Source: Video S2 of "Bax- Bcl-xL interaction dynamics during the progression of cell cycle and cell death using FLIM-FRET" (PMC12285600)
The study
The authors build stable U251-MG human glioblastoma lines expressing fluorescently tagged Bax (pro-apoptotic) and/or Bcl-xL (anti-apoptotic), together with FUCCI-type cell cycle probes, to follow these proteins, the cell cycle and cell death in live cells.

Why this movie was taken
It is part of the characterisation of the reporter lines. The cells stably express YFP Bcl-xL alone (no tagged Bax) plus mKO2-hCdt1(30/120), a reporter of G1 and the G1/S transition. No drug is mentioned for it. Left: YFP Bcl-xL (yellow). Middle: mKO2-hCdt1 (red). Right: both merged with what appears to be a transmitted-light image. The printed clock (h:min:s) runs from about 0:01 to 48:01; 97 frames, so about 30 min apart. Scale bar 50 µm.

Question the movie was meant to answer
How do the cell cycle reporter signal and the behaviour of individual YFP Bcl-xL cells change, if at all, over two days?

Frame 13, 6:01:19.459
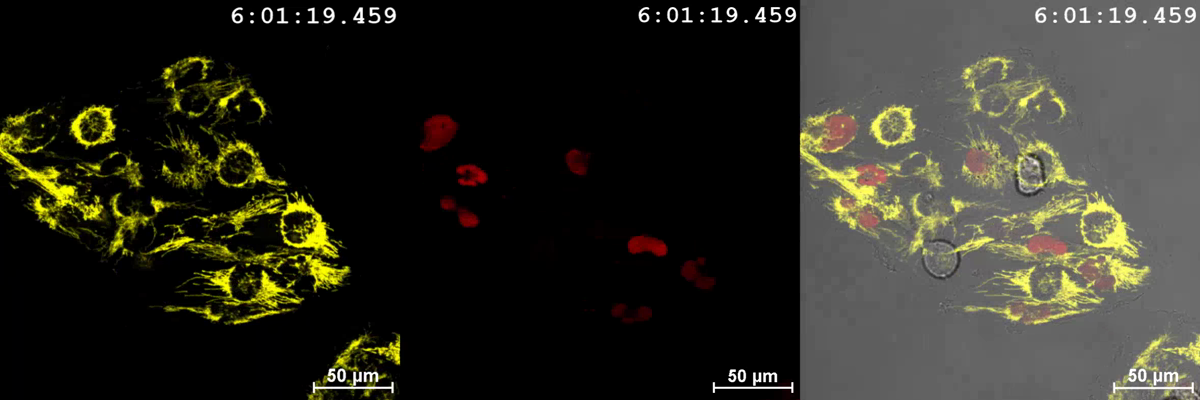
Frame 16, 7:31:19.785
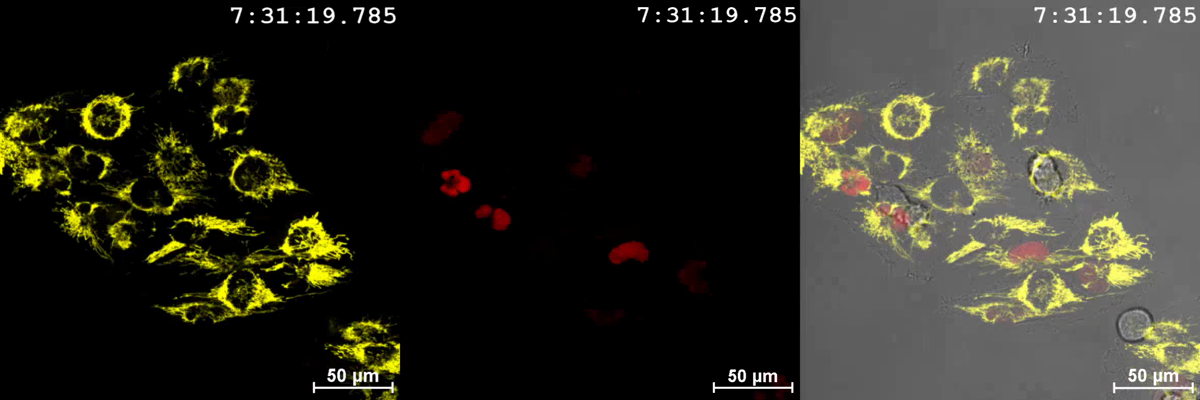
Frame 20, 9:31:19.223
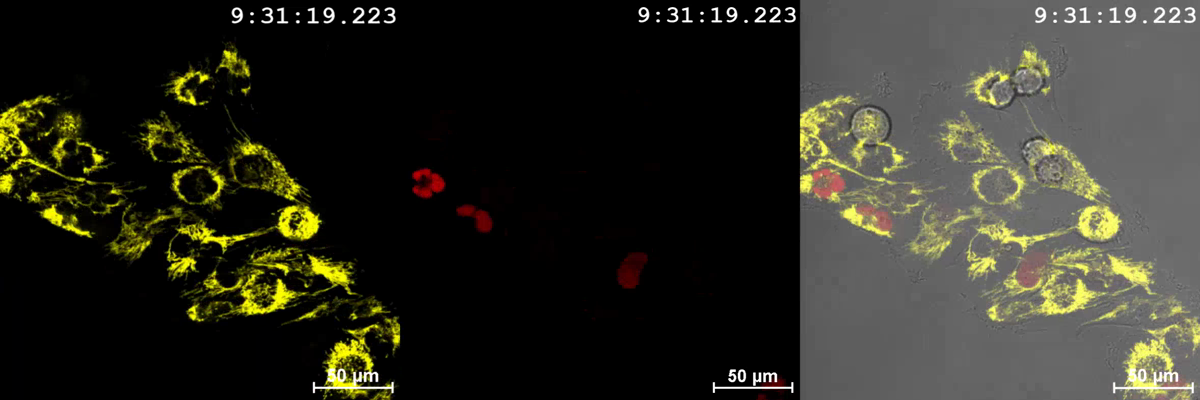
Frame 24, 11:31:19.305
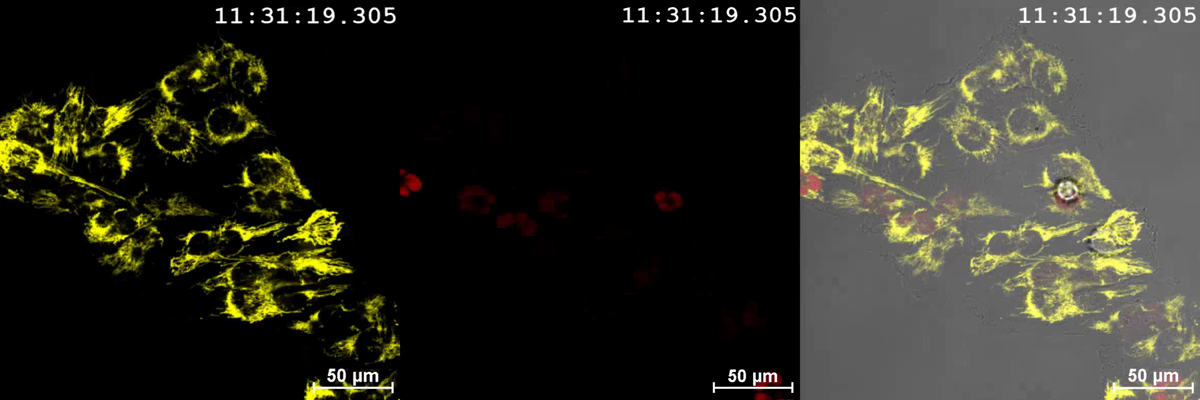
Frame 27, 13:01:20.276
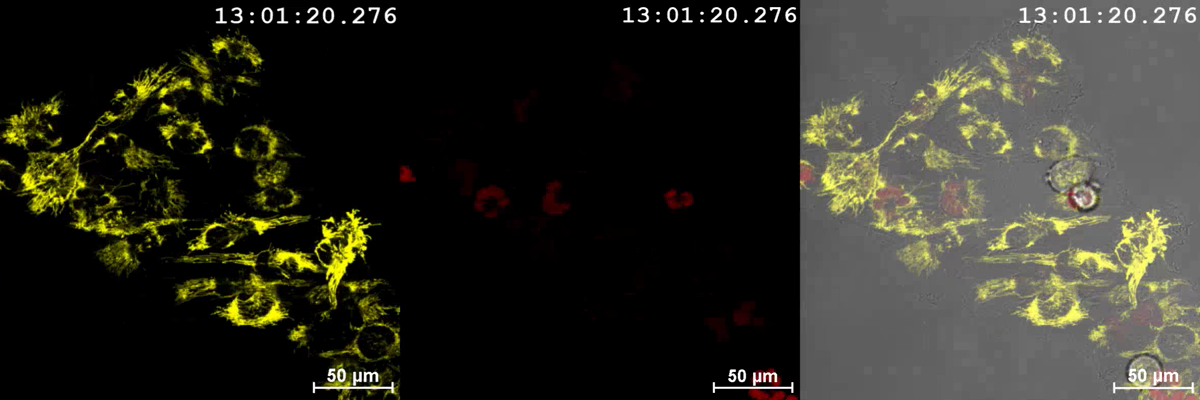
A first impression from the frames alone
The cell that fails to divide had already spent about a day attached, mKO2-negative and with a large nuclear void. Seen: a well-spread lower cell with no detectable mKO2-hCdt1 can be followed from about 6 h to its rounding at about 27 h. The dark nuclear space inside its YFP Bcl-xL ring looks wider at 17-21 h than at 6-8 h and wider than in neighbouring cells. Other mKO2-negative cells rounded and divided during this time. Established: hCdt1 reporters are low in S, G2 and M. Inference: the cell may have had a very long S/G2, or re-replicated or become tetraploid, and then entered a mitosis it could not finish. In that case the fault began long before rounding. Bcl-xL could let such a cell survive, but the movie cannot show that. A silenced reporter or a swapped identity during the 24.5-27 h migration would also explain it.

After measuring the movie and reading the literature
A cell's long G1-reporter silence before failed division
One untreated glioblastoma cell showed no G1 signal for at least 27 hours, then rounded up and stayed an undivided ball for about 20 hours until filming ended, but its nucleus was no larger than in some neighbours that also rounded up, one of which divided.

The tests that would decide this are missing: no geminin, DNA, chromatin or viability label exists in the film, and only one neighbour could be timed. What follows concerns 1 cell.

mKO2-hCdt1 lights the nucleus in G1 and is lost in S, G2 and M (established). The first reader proposed that a cell which later became an undivided sphere had already spent about a day without reporter and with a large nuclear space, so its trouble began before rounding.

The tracking holds, and is stronger than claimed. The cell is followed in every frame from the start. Its mitochondrial ring turns directly into the sphere at frames 55-56. The crowded interval is frames 22-27, when a neighbour losing its red lies above it; the bright lower ring remains continuous. Median core red is zero in 54 of 54 frames, while a similar measurement follows the neighbour's fall from 95 to 8. The cell was therefore reporter-negative for at least 27 h. One neighbour probably took about 13-16 h from red loss to rounding. The sphere then lasted about 20 h to the end, whereas clear dividers were round for about 0.5-2 h. Another cell in the film stayed round for at least 4 h.

The nuclear-size part is weak. Void area was 377 um2 at 6-8 h and about 415 at 17-21 h, only 10% more, after a dip to 283. Three early-dividing neighbours measured 278-315, but one that later divided measured 381 and another that rounded measured 441. Nuclear area gives no support for re-replication, though a cell tetraploid from the start is not excluded.

The best reading is a long S/G2 followed by an incomplete mitosis, about 45% likely. The main rival is that this cell's reporter was silent or too dim: it is never seen red, and the file clips black to zero. A dying or loosely attached sphere is also possible. Whether delay caused failure, and any role of Bcl-xL, are untested. Long-lived undivided spheres appear in 2 of 2 other movies viewed, so persistence is not special to the Bcl-xL-only line.

In the parts read, the paper cites the video only as evidence of reporter expression. Figure 3 shows slow S-phase progression of the YFP Bcl-xL population, which fits a long negative phase. Supplement pages other than 3, including Fig S3, were not opened because the call limit was reached. The nearest paper opened finds mitosis insulated from interphase length unless Cdk1 feedback is weakened, which does not favour the proposed link. BCL-XL restraint of mitotic death is known. What remains is one suggestive example of a known kind.

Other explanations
1) Silenced or too-dim mKO2 in this cell: about 25%. For: never seen red; brightness varies among cells; clipped black level. Against: many neighbours do switch red on and off. Untested for this cell.
2) Re-replication or tetraploidy before rounding: about 10%. For: upper-range void. Against: about 1.2x its own start, non-monotonic (dip to 283), overlap with divider J; doubled nuclear volume would give about 1.6x area at constant shape (inference). A cell already tetraploid at frame 1 is not excluded.
3) Rounding is death, detachment or imaging stress rather than mitosis: about 15%. For: 20 h as a sphere; long-lived spheres in s02 and s04. Against: no blebbing or fragmentation.
4) Identity swap at 22-27 or 52-55: about 5%.
5) Display artefact: no repeated or spliced frames (frame differences 7.3-9.8), other nuclei stay red throughout. Unlikely for the absence of red, but black clipping feeds rival 1.

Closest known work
Nearest opened: PMC5077699 (passages): in MCF10A, RPE and HeLa single cells mitotic duration is insulated from earlier phases (r about 0.30), but weakened Cdk1 positive feedback makes mitosis longer and couples it to cell-cycle length. Same: asks whether long interphase goes with altered mitosis. Differs: many cells, other lines, mitotic markers, no failed division. Note that its unperturbed result speaks against a delay-failure link.
PMC10764939 (opened, passages): BCL-XL restrains apoptosis in unperturbed cycles and mitotic arrest; overexpression reduces apoptosis in mitotic-arrested cells. Differs: HeLa/RPE1, nocodazole, no pre-mitotic delay.
Listings only, not opened: PMC9520339, PMC12316910, PMC5755723 and PMC9865596 (the last includes irradiated U-251).
What is left as new: only one timed example, in an untreated YFP Bcl-xL U251 cell; no new mechanism.

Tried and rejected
Rejected: identity loss at 24.5-27 h. Rejected as a discriminating sign: large nuclear void (J and F overlap). Rejected: red missed by the measurement (finds a positive neighbour). Rejected: sphere dividing at frame 97 (one frame only). Rejected: persistence of spheres specific to the Bcl-xL-only line.
Against my reading: +10% void growth only, with a dip to 283; two neighbours overlap; left-censored start; never seen red; another long-rounded cell in the same film; long-lived spheres in 2 of 2 other movies; published insulation of mitosis from interphase length.
Not done: S/G2 distribution over lineages, sphere area over time, pre-rounding tracking in s02 and s04, viewing of s05, supplement pages other than 3.

